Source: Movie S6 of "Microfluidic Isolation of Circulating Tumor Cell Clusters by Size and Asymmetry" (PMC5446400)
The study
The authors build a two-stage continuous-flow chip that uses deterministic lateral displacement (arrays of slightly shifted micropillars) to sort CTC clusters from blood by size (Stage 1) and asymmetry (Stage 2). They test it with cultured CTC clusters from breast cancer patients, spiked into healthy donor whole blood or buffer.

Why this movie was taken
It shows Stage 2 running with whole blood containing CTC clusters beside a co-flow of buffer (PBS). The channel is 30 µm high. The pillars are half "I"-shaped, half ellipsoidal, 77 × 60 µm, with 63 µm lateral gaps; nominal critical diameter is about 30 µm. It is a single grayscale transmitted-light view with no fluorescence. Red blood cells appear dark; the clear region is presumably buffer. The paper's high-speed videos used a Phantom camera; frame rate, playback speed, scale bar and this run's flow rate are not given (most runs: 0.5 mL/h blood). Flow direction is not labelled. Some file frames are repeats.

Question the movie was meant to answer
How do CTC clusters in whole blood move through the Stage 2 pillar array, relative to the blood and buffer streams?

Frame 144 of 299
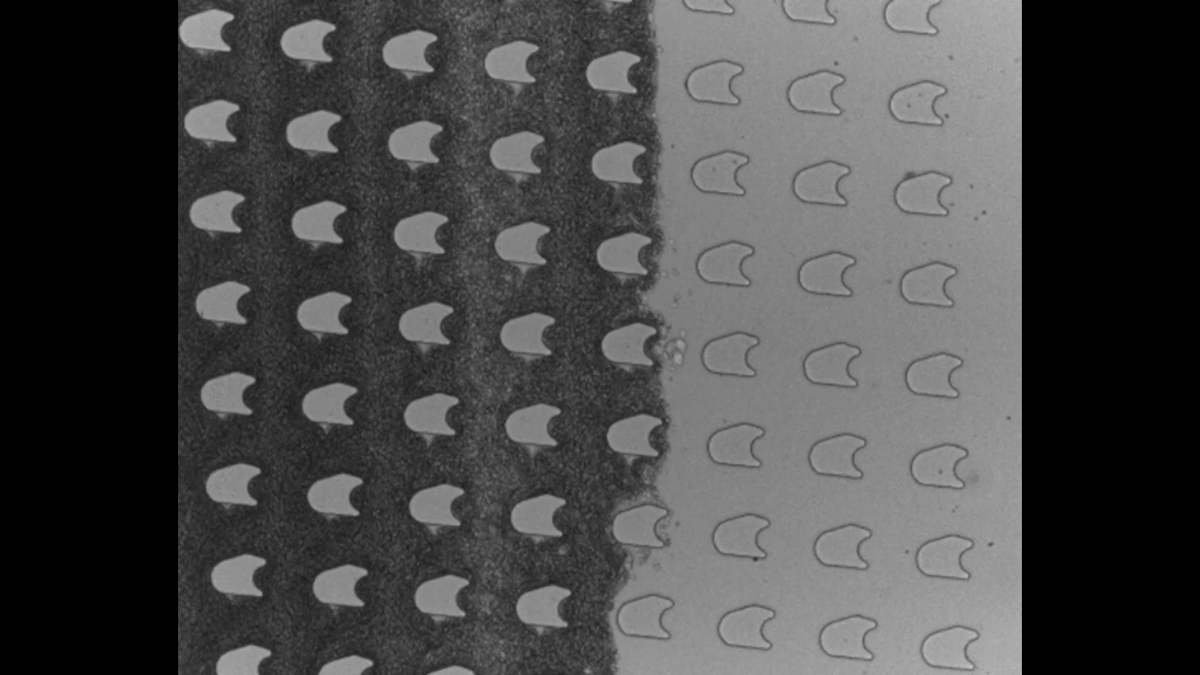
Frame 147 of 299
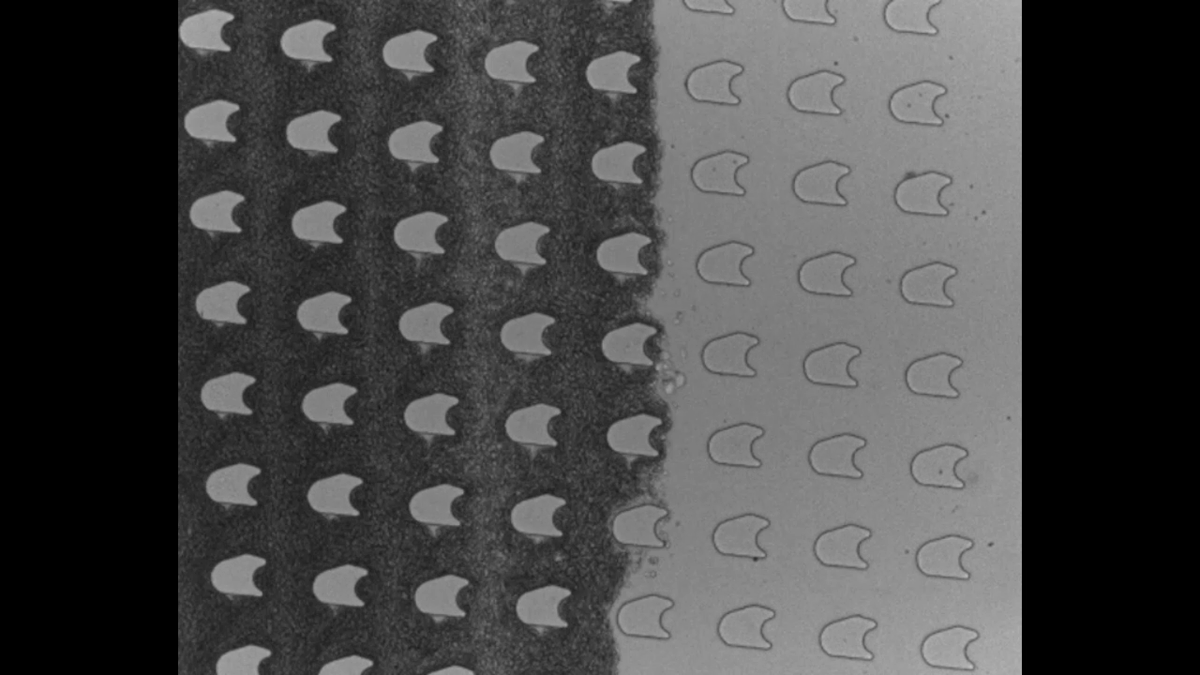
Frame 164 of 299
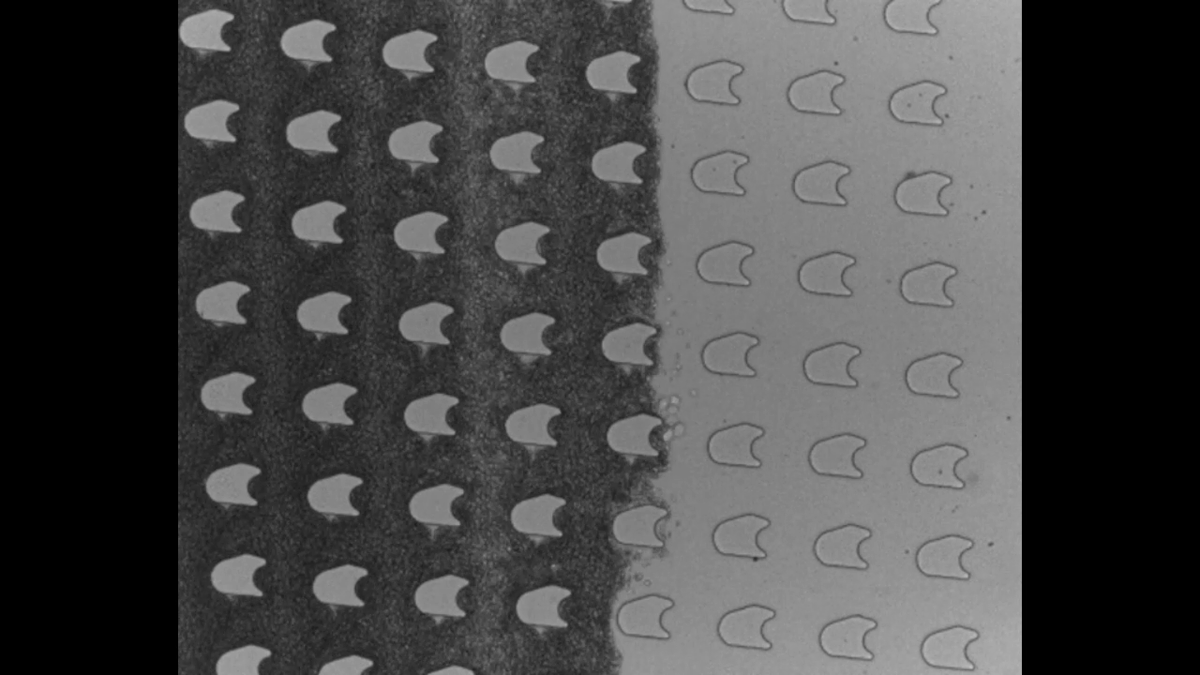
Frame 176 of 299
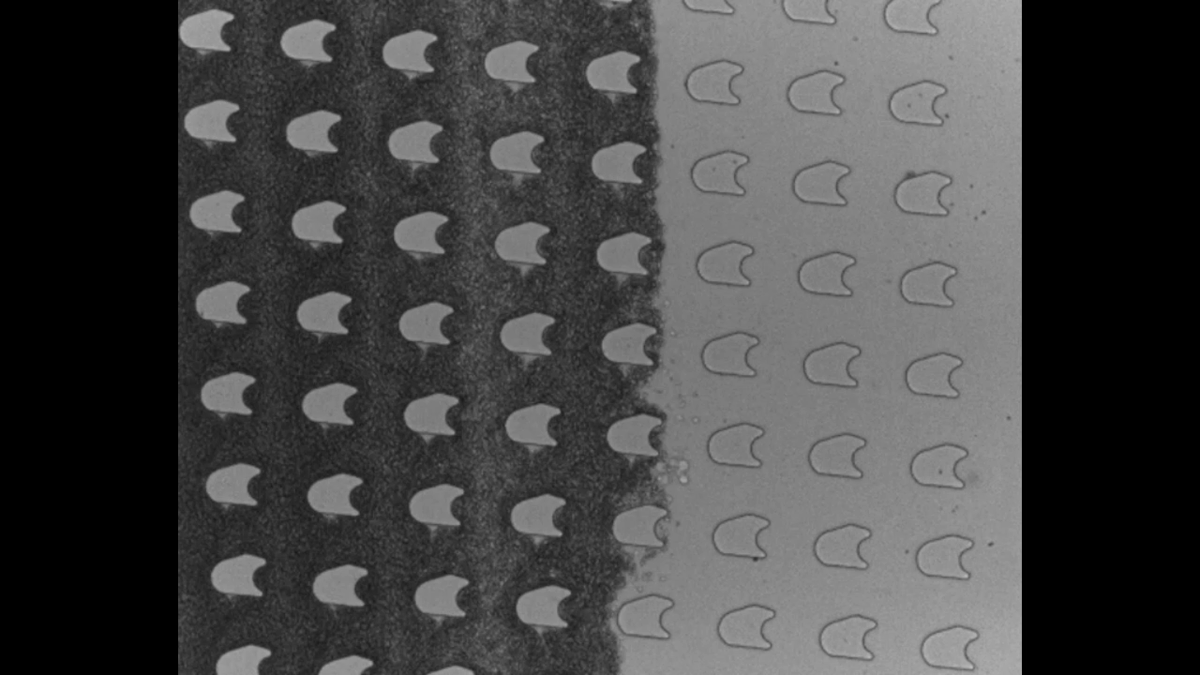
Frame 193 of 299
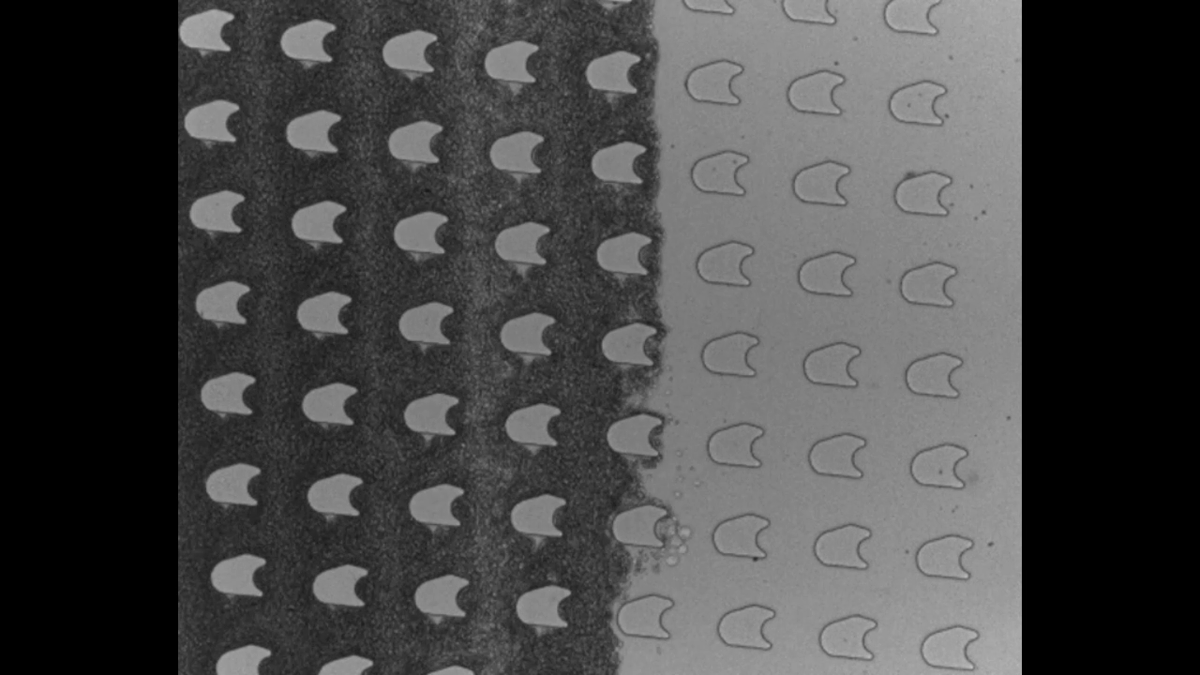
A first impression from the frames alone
The cluster strings out in gaps and regathers into a rosette, acting as a pliable particle. Seen in frames: rounded cells lie in two groups one behind the other at 164, side by side at 176, and as a compact rosette at 201; they draw into a file beside pillar 7 and bunch again by 217. Established knowledge: sorting by lateral displacement depends on effective size, and deformable or rotating particles change theirs. Inference: junctions may allow cells to roll over one another, so effective size would change within each row and bumping would depend on how fast the cluster regathers. Rigid rotation of a flat, irregular group could explain part of it.

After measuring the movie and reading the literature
Tumor cell clusters tumble, and partly bend, between pillars
In the two clusters where cells could be followed one by one, passing a row of pillars turned the cluster over and, at some steps but not others, also changed the distances between its cells by more than measurement error.

Does a tumor cell cluster passing Stage 2 pillars string out and regather like a pliable body, or does it simply turn? The causes and consequences cannot be tested here: there is no rigid control, no junction label, and too few clusters to relate shape to bumping. Only the shape change itself can be checked.

The listed arrangements are present: groups in line at 159-164, side by side at 171-176, a rosette by 201. But the file holds about one new image per six frames, and the 'file' at the last pillar is a 2-1-2 column. For frames 144-200, blood prevents a fair test: my rigid fits did hardly better than a mirrored null.

In clear buffer I compared five cells, allowing every identity assignment. From 206 to 212 the cluster is nearly, not perfectly, rigid: misfit 1.97 px against a jitter limit near 1.0. The column is almost symmetric, so its turn is ambiguous by half a revolution. From 212 to 218 no assignment fits (3.59 px), and the longest distance falls from 36.2 to 29.1 px. Tilt under the low ceiling explains only about 5%. So one of two clear steps shows a large non-rigid change.

Movie S5, free of blood around the cluster, gives a second case. Two of eight comparisons are rigid within jitter, three slightly beyond, three clearly beyond. In 105→111 the cluster turns 36° with distances fixed within 1.4 px, so the method can recognise rigidity. In 111→117, beside a pillar, one end cell swings out: one distance goes from 16 to 26 px while eight of ten change by 3 px or less. The length later shortens, but that contact stays open. Movie S2 is closer to rigid: about 456° of summed turning with mild bending that largely reverses. Movies S1, S3 and S4 were too coarse at the scale viewed.

So the interpretation is partly supported. Two of two clusters followed cell by cell change shape at some steps, on top of turning. Hinge-like contacts are my inference. Cells rolling over one another, and bumping that depends on regathering, are not shown.

The paper reports rotation and draws fixed axes; deformation is absent from the searched text and the figures opened. Unfolding of clusters into single file in narrow channels is established, as is shear-stretch of doublets. What is left is a mild version of known behaviour in gaps that do not force it: a small caution against treating cluster length as fixed.

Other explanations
1. Pure rigid in-plane rotation (about 12%). For: S5 99→105 and 105→111, S2 image to image, and S6 206→212 roughly. Against: no assignment of identities fits S6 212→218 or S5 111→117 (rms 3.59 and 4.38 px, jitter limit about 1.1).
2. Rigid rotation with out-of-plane tilt (about 10%). For: channel about two cells deep; small misfits of 1.4-2 px in S5 and S6 could be this. Against: tilt of a 36 px cluster under 30 µm shortens it about 5%, not about 20%; the Methods' ±10% height tolerance adds only a little, by inference. In S5 only distances to one end cell open while the rest hold.
3. Wrong or hidden cells (about 8% for the core result; much likelier for frames 144-182). For: in S6 automatic fits on all blobs matched a mirrored null almost as well, and registration was 0.49-0.62 against 0.37-0.44. S5 has six or so cells and I tracked five. Against: the sorted-distance test needs no identities, and S5 has no blood around the cluster.
4. Repeated frames or display processing: repeats exist but cannot create new distances.

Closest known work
Nearest opened: PMC13197843 (passages): states that clusters of over 20 cells pass linear capillary constrictions by unfolding into single-file chains, and studies break-up at bifurcations. Same: tumor clusters rearrange in flow. Differs: channels of about cell width or less, forced unfolding.
PMC9288269 (review, passages): reports Au et al.'s capillary device, clusters of up to 20 cells crossing 5-10 µm constrictions by reorganising into single file. Original paper not opened.
PMC10145537 (passages): tumbling and kayaking of doublets, which can be stretched by shear; straight inertial channel, no pillars. It cites PillarX (2022), which by title profiles cluster deformability; not opened, not found.
PMC5446400 (source, opened): same clusters and pillars; rotation only.
PMC10892238 (abstract only): red cells of different deformability sorted on I-shaped pillars; single cells.
Left as new: mild shape change of two multi-cell clusters passing displacement pillars whose 63 µm gaps are not narrower than the cluster.

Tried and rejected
Rigid matching over all detected S6 blobs: 4-7 matches, mirrored null 4-6, and non-adjacent pairs 4-7, so not discriminating. Image registration in S6 with blood and pillars: 3 of 9 steps had a mirrored match as good or better by more than 0.01, and one more was within 0.01; with background removed, 0.49-0.62 against 0.37-0.44. Low S6 correlation is not used as evidence of bending, because S6 contrast is poor, even though downsampled S2 with noise keeps 0.79-0.93. S2 outline length (93-107 px, excluding frames 82-86 where the mask looks enlarged) is weak evidence alone. Length against pillar position is not claimed. My first statement that 206→212 was simply rigid is narrowed: its misfit (1.97 px) is above jitter.

